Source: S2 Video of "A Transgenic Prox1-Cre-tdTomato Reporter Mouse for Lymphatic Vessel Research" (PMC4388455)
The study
The authors make a mouse line carrying a Cre-dependent tdTomato reporter, cross it with a tamoxifen-inducible Prox1-Cre-ERT2 line, and test its use for imaging lymphatic vessels and for other lymphatic research.

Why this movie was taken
It is part of a test of the reporter for intravital microscopy of dendritic cells. Bone marrow-derived dendritic cells from CD11c-YFP mice (shown green) were injected into the ear pinna of a Prox1-Cre-tdTomato mouse; 4-6 h later the ear of the anaesthetised mouse was imaged on an inverted confocal microscope. Red is tdTomato, used to label lymphatic vessels. The large upper-left panel is the face-on view; the right and bottom panels are orthogonal (depth) views of the same volume, and the thin white crossed lines mark the position of the sections. A z-stack was taken every 30 s for 1 h; the printed clock runs from 0 to 1 h; playback is 5 frames per second. Scale bar 20 µm.

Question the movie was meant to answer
How does a dendritic cell behave in relation to a lymphatic vessel over time, and where does it lie in depth relative to the vessel?

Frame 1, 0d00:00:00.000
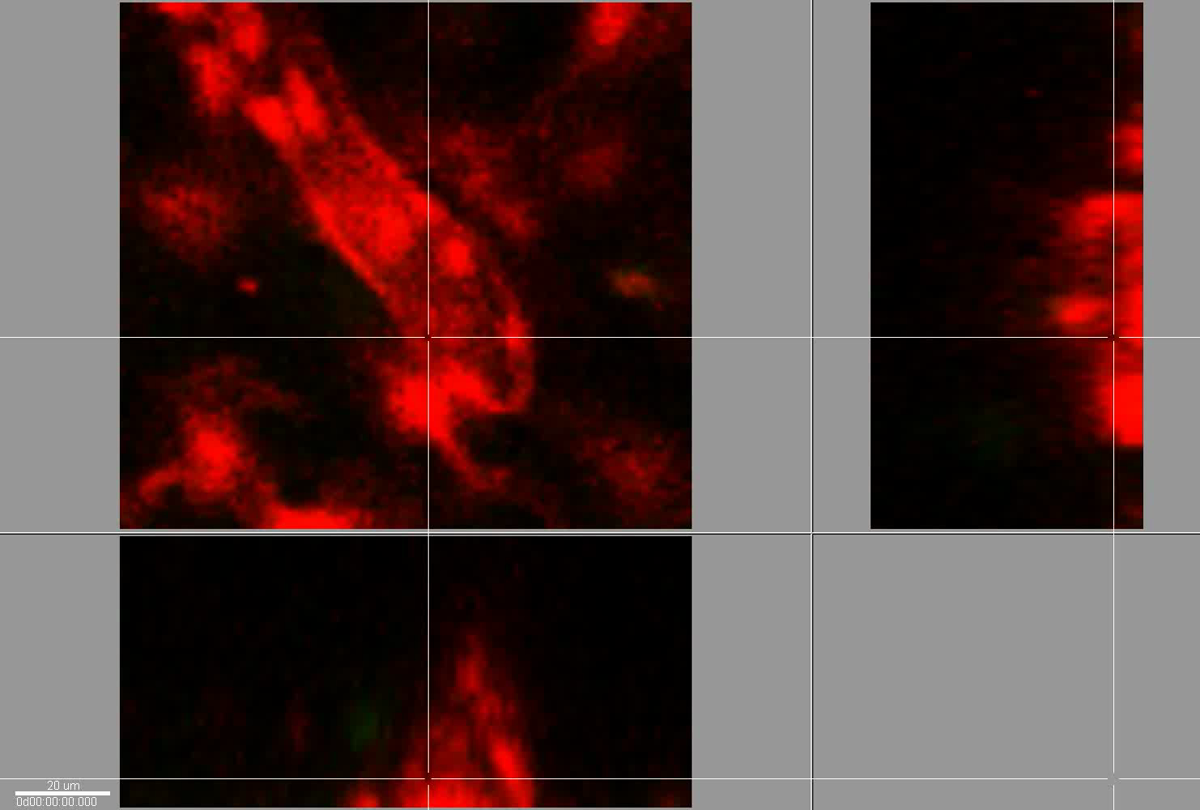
This is the exit route that dendritic cells take from skin. Initial lymphatics are thin-walled tubes of Prox1-expressing endothelium, labelled here by tdTomato after Cre recombination. In other work, their oak-leaf-shaped cells are joined by discontinuous, button-like junctions, leaving flaps and basement membrane gaps through which dendritic cells squeeze [PMC6426755]. The endothelium secretes CCL21, which guides CCR7-bearing dendritic cells to the wall; once inside, they crawl before flow carries them toward the draining node. The experiment asks whether a transferred CD11c-YFP cell approaches, contacts or enters a vessel, with depth views separating true entry from mere overlap.

At the start, one lymphatic about 20-24 µm wide crosses the tissue and ends in a rounded, irregular tip. In the wider-field recording of the same ear it also ends bluntly here, so this is probably a blind-ended capillary. The depth sections cut it at the edge of the stack, so only part of its wall and lumen is sampled. Compact tdTomato-positive bodies scattered outside it are probably isolated, non-vessel cells, so tdTomato alone does not define a lymphatic.

Two weak YFP patches are probably dendritic cells in the interstitium: one beside the vessel's flank, about 11 µm in depth from the chosen plane, the other below the tip and about 25 µm from it. Neither is clearly inside. The small spot carrying both signals on the vessel's other side resembles spots scattered across the wider field, some centred in what look like hair follicles, so it is probably autofluorescent hair.

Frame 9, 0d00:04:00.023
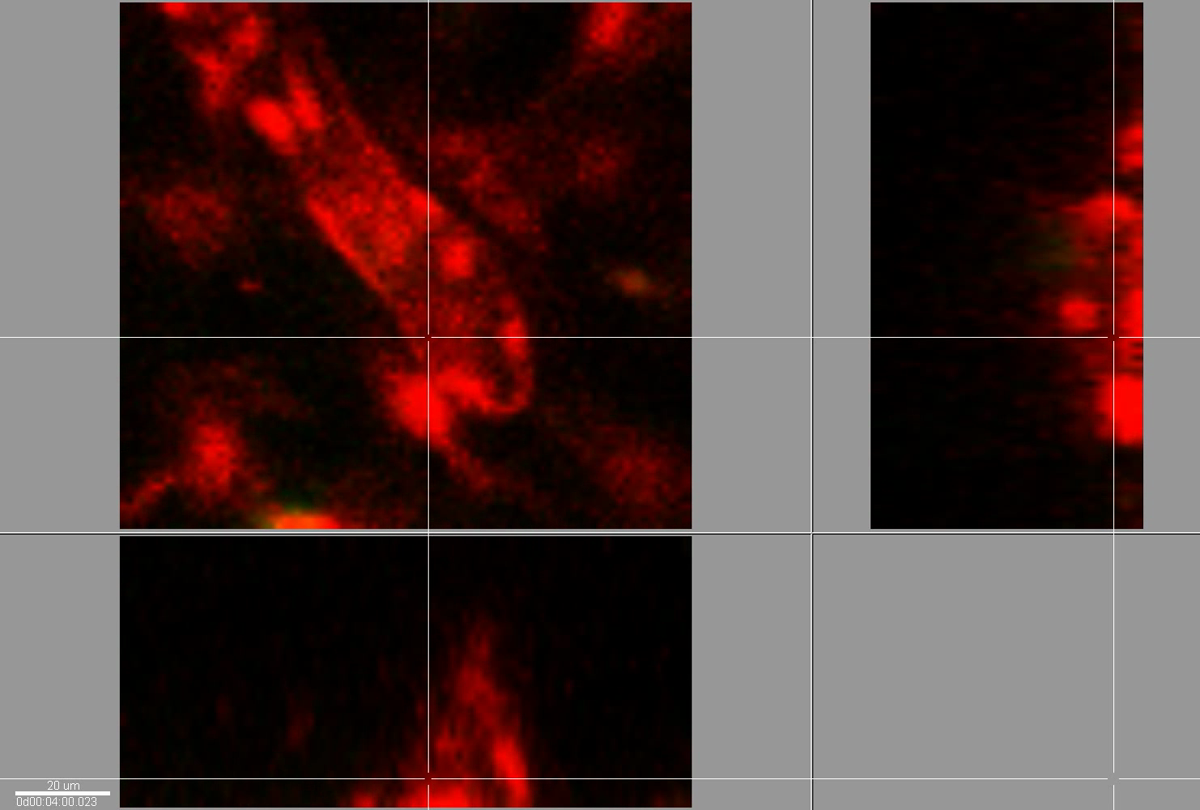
Dendritic cells are on the move while the lymphatic holds still. The vessel wall and its rounded tip keep their shape over these 4 min, so changing YFP signal beside it reflects moving cells rather than tissue drift. One faint cell creeps along the vessel's outer flank at roughly 2 µm/min; the wider-field recording follows it without a break, and by 4 min a fixed depth section catches it about 10-12 µm from the plane. The deeper patch below the tip leaves its depth section by about 3 min. A faint YFP cell is then visible in the interstitium nearby in the wider view, probably the same cell.

From about 2 min, YFP also brightens over a tdTomato-positive body at the tissue edge. The wider view shows a much larger, branched YFP-positive cell, or a small group, stationed just outside this field and extending into it. The body it touches is compact rather than tubular, so this is probably contact with an isolated tdTomato-positive cell, not a second lymphatic. Extending and probing without travelling is typical of a dendritic cell sampling its surroundings.

The small doubly labelled spot stays put, as expected for autofluorescent hair.

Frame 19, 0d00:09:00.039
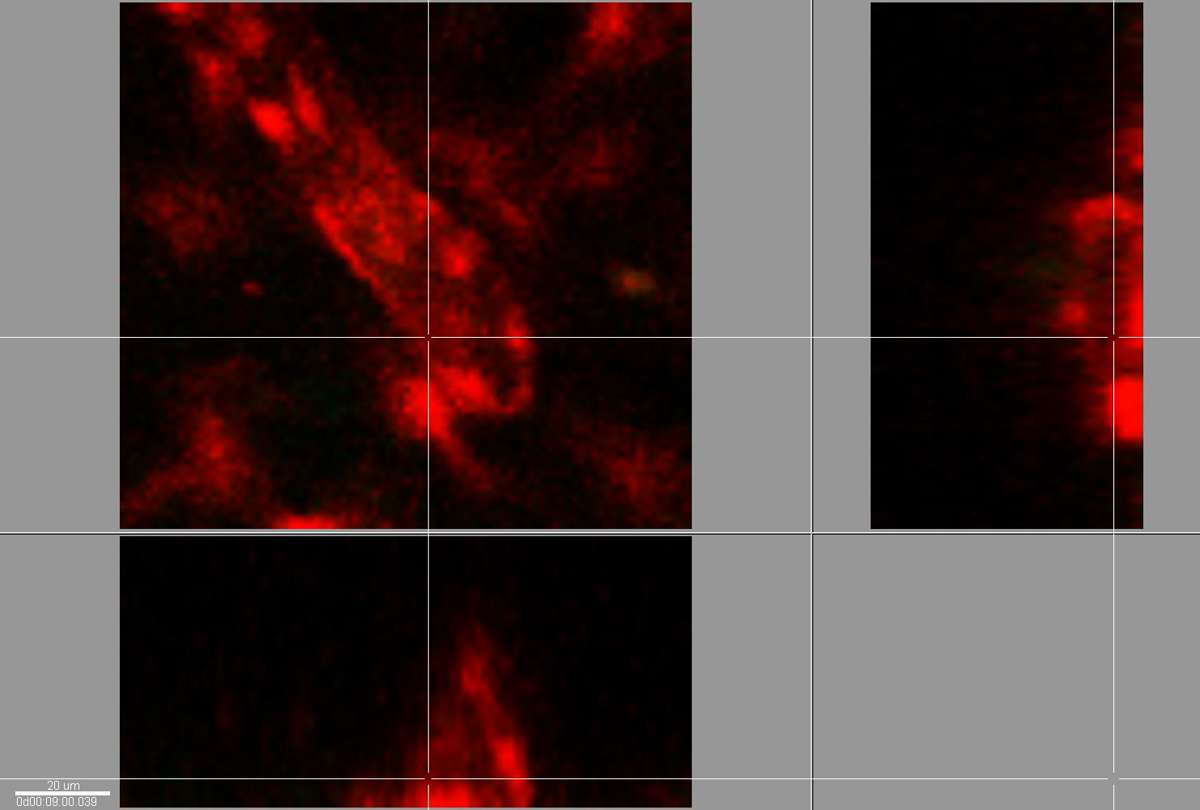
The large branched dendritic cell at the tissue edge pulls back. Its YFP weakens from 5 min and is gone from this field by about 6.5 min, while the tdTomato-positive body it touched remains. In the wider-field recording the cell itself stays close by, just outside the frame, so this is a retracted extension rather than a departure or an entry into a vessel.

On the main lymphatic, the faint YFP on its deeper flank stays throughout, about 12 µm from the chosen plane. It is one dendritic cell lingering along the outer wall, perhaps held by adhesion or probing for a gap. The endothelium beside it shows in depth as an arch around a darker lumen, but the YFP is too diffuse here to say whether the cell touches the wall.

The barely detectable YFP patch in the interstitium near the vessel tip is another dendritic cell. In the wider view it persists over these minutes, grows brighter and drifts slowly beside the vessel end, so it is probably rising toward the plane. The vessel itself does not remodel.

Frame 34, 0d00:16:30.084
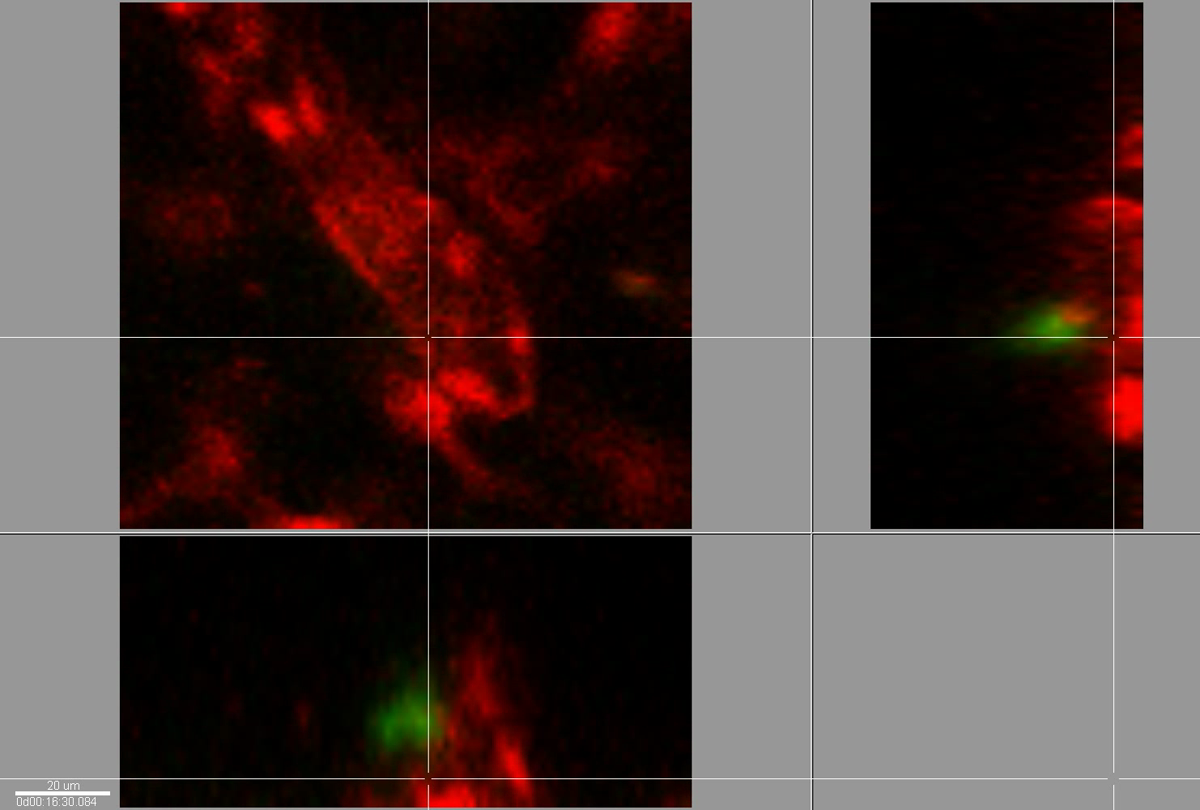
A dendritic cell crawls through the interstitium to the lymphatic and now abuts its outer wall. This is the movie's clearest contact so far. YFP appears beside the vessel at about 11.5-13 min, then shifts some 8-9 µm toward it between 14 and 16.5 min. That is 3-4 µm/min, consistent with amoeboid crawling, perhaps up a CCL21 gradient, though no chemokine is imaged. YFP brightens in the depth sections because the cell body is moving into them.

The cell, about 15 µm across, lies roughly 12 µm in depth from the chosen plane, so the face-on view barely registers it. Its edge overlaps a tdTomato-positive patch of wall in one depth section, but most of the body still sits outside. Axial blur could exaggerate this overlap, so entry is not shown.

It is the faint interstitial cell seen earlier near the vessel tip: the wider-field recording follows it without a break to the wall. The lingering cell on the vessel's flank is a second cell. Its YFP becomes hard to see in these sections, but in the wider view it stays against the outer flank, so two dendritic cells now sit outside the same lymphatic end.

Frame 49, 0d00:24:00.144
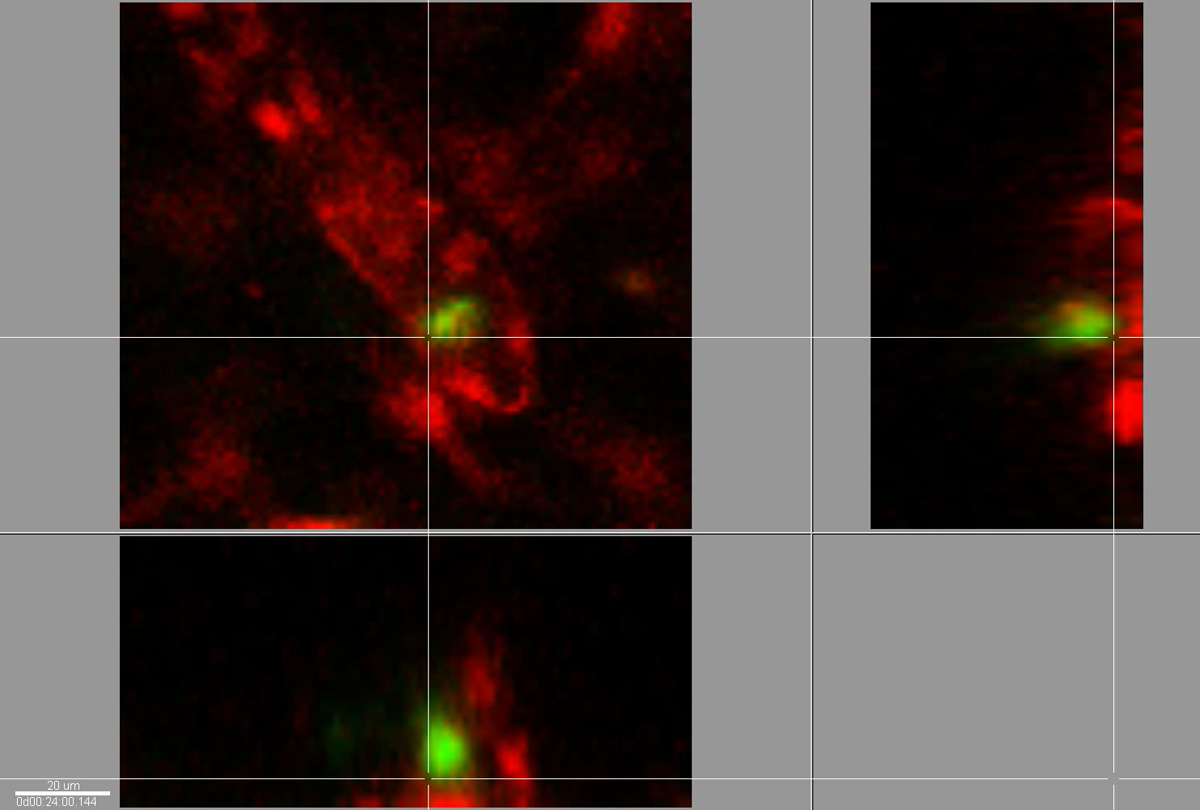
The dendritic cell now pushes from the outer surface into the lymphatic wall, and perhaps through it. Between 16.5 and about 20.5 min its body advances some 7-8 µm toward the vessel axis and about 4 µm toward the chosen plane. It then almost stops, and YFP appears face-on just inside the vessel's margin. In depth, the cell narrows from about 15 to 8 µm, lying under the side wall and against the tdTomato-positive floor.

A compact, slowed body suits a cell squeezing through a gap, where actomyosin contraction would push the nucleus through. In other work the openings between flaps are only about 0.5-1 µm wide, so entry requires pushing and squeezing [PMC6426755]. Lying within a fold of wall would look similar, and the near-side wall is too faint here to place the body fully in the lumen. The vessel keeps its shape, so no broad opening is needed.

The large branched cell at the tissue edge extends into the field again from about 20 to 23 min, then withdraws. Faint YFP about 20 µm behind the main cell is the flank cell, which has slid back along the outer wall toward the contact site and could follow.

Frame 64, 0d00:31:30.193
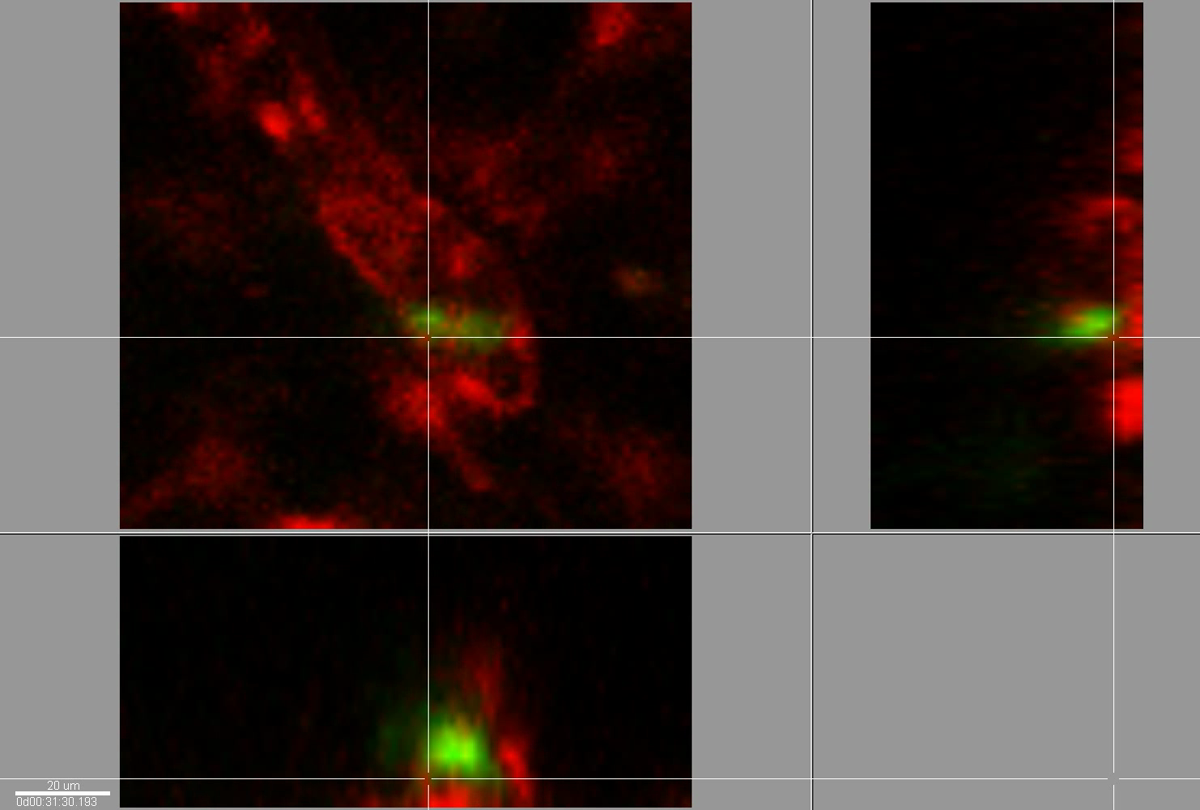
The dendritic cell appears to hold at the lymphatic wall for several minutes, then spreads abruptly across the vessel. Until about 30.5 min its body stays just inside the near margin while its YFP in the face-on plane dims and recovers, so it is probably shifting in depth and probing without net progress. Within the next minute, YFP stretches into a two-lobed band some 20 µm long, from the near margin almost to the opposite wall. In depth, the body widens to about 12 µm and shifts toward the far wall, above the tdTomato-positive floor.

A dumbbell form would fit a cell pulling its rear through a narrow gap after its front has spread in the lumen. This strengthens the case for entry, but the near wall still cannot be traced around it.

The lobes could also be two cells: the faint follower signal closes by roughly 10 µm and now sits against the main body. Another weak YFP patch emerges in the interstitium beyond the vessel tip, about 20 µm from the plane.

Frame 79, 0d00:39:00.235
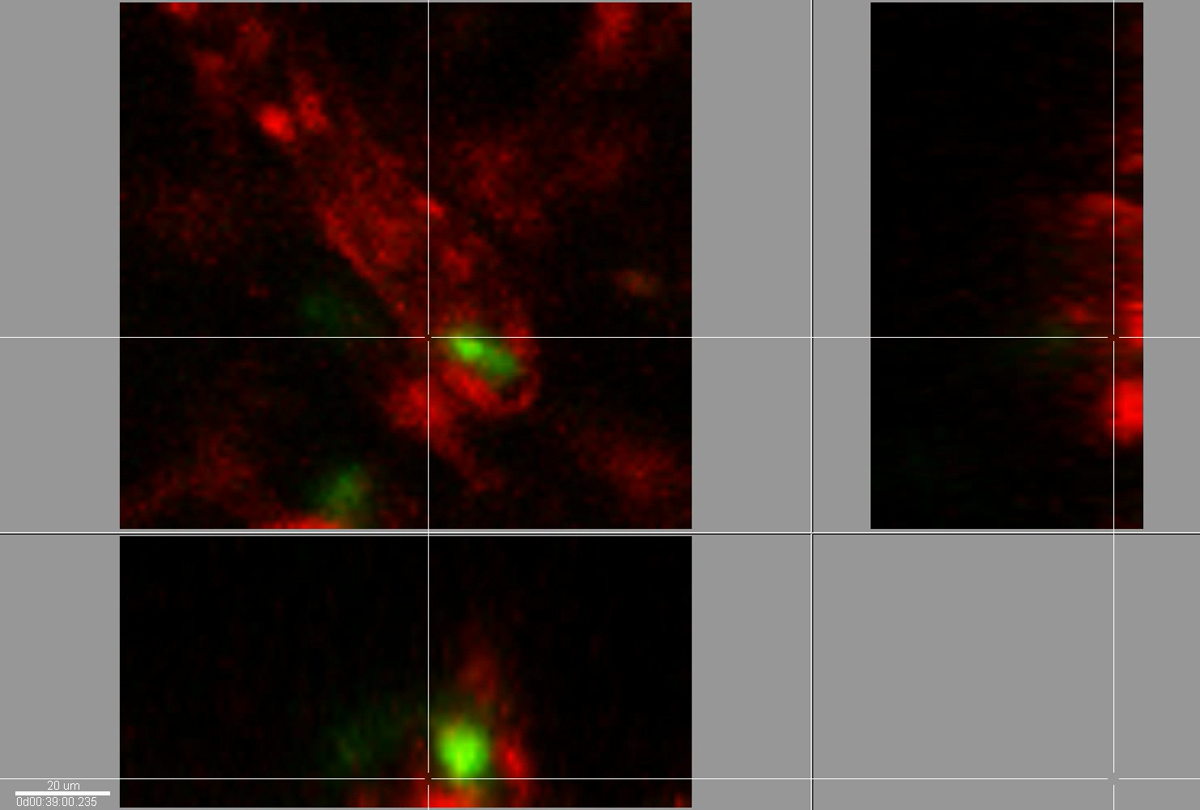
The dendritic cell now appears to leave its entry point and crawl inside the lymphatic. Until about 35 min it alternates between stretching across the vessel and pulling back to the near margin, so its earlier spreading was not lasting progress. After that the body moves about 10 µm toward the rounded tip and lengthens in that direction. From about 37 min YFP almost vanishes from the depth section at the near margin, suggesting that its rear has come free. In the other section it sits as a compact body between floor and far wall, which makes a luminal position likely, although the near wall remains faint. In other work, newly entered cells crawl semi-randomly and often change direction in these capillaries rather than being carried by lymph [PMC6426755].

The follower separates again and stays outside, about 20-25 µm behind, drawing back along the outer flank; the two lobes were therefore probably one cell.

The weak interstitial cell beyond the vessel tip brightens as it rises into the plane and by 38 min lies beside the compact tdTomato-positive body at the tissue edge. It is passing the lymphatic end without touching it.

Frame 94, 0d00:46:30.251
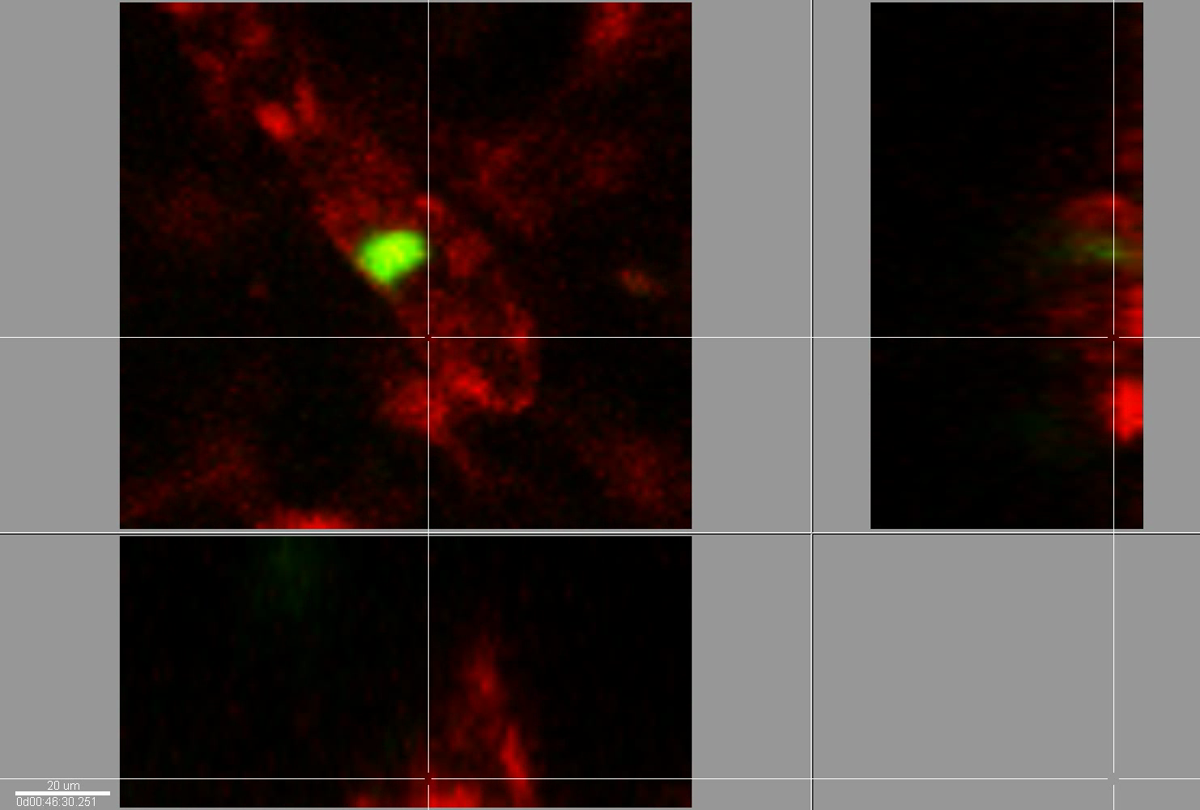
The dendritic cell now moves as if free inside the lymphatic: it explores the rounded tip, stops, then turns and runs back along the vessel. It first draws back some 6 µm toward its entry site at about 40.5 min, then settles into the tip. By about 43.5 min it has rounded up to about 14 µm, and its edge follows the curve of the tip wall. This suggests a cell confined at the blind end of a capillary.

From about 44 min it reverses, covering roughly 34 µm in 2.5 min. It dips out of the face-on plane on the way, then returns bright against the near margin. At about 45.5-46 min one depth section cuts its whole body beneath the arched wall, the strongest evidence yet for a luminal position, although crawling along the outer surface is not fully excluded.

At about 14 µm/min, with a peak near 17, it far exceeds its earlier interstitial pace. Leaving a blind tip would be the draining direction, but flow is not measured. In other work, lymph in such capillaries can move at up to 200-300 µm/min while most dendritic cells crawl along the wall [PMC6426755], so this speed alone does not require transport by lymph.

The follower's YFP fades without visible entry, and the interstitial cell at the tissue edge leaves by about 43 min. Another faint YFP cell appears about 45 µm from the plane, far from this vessel.

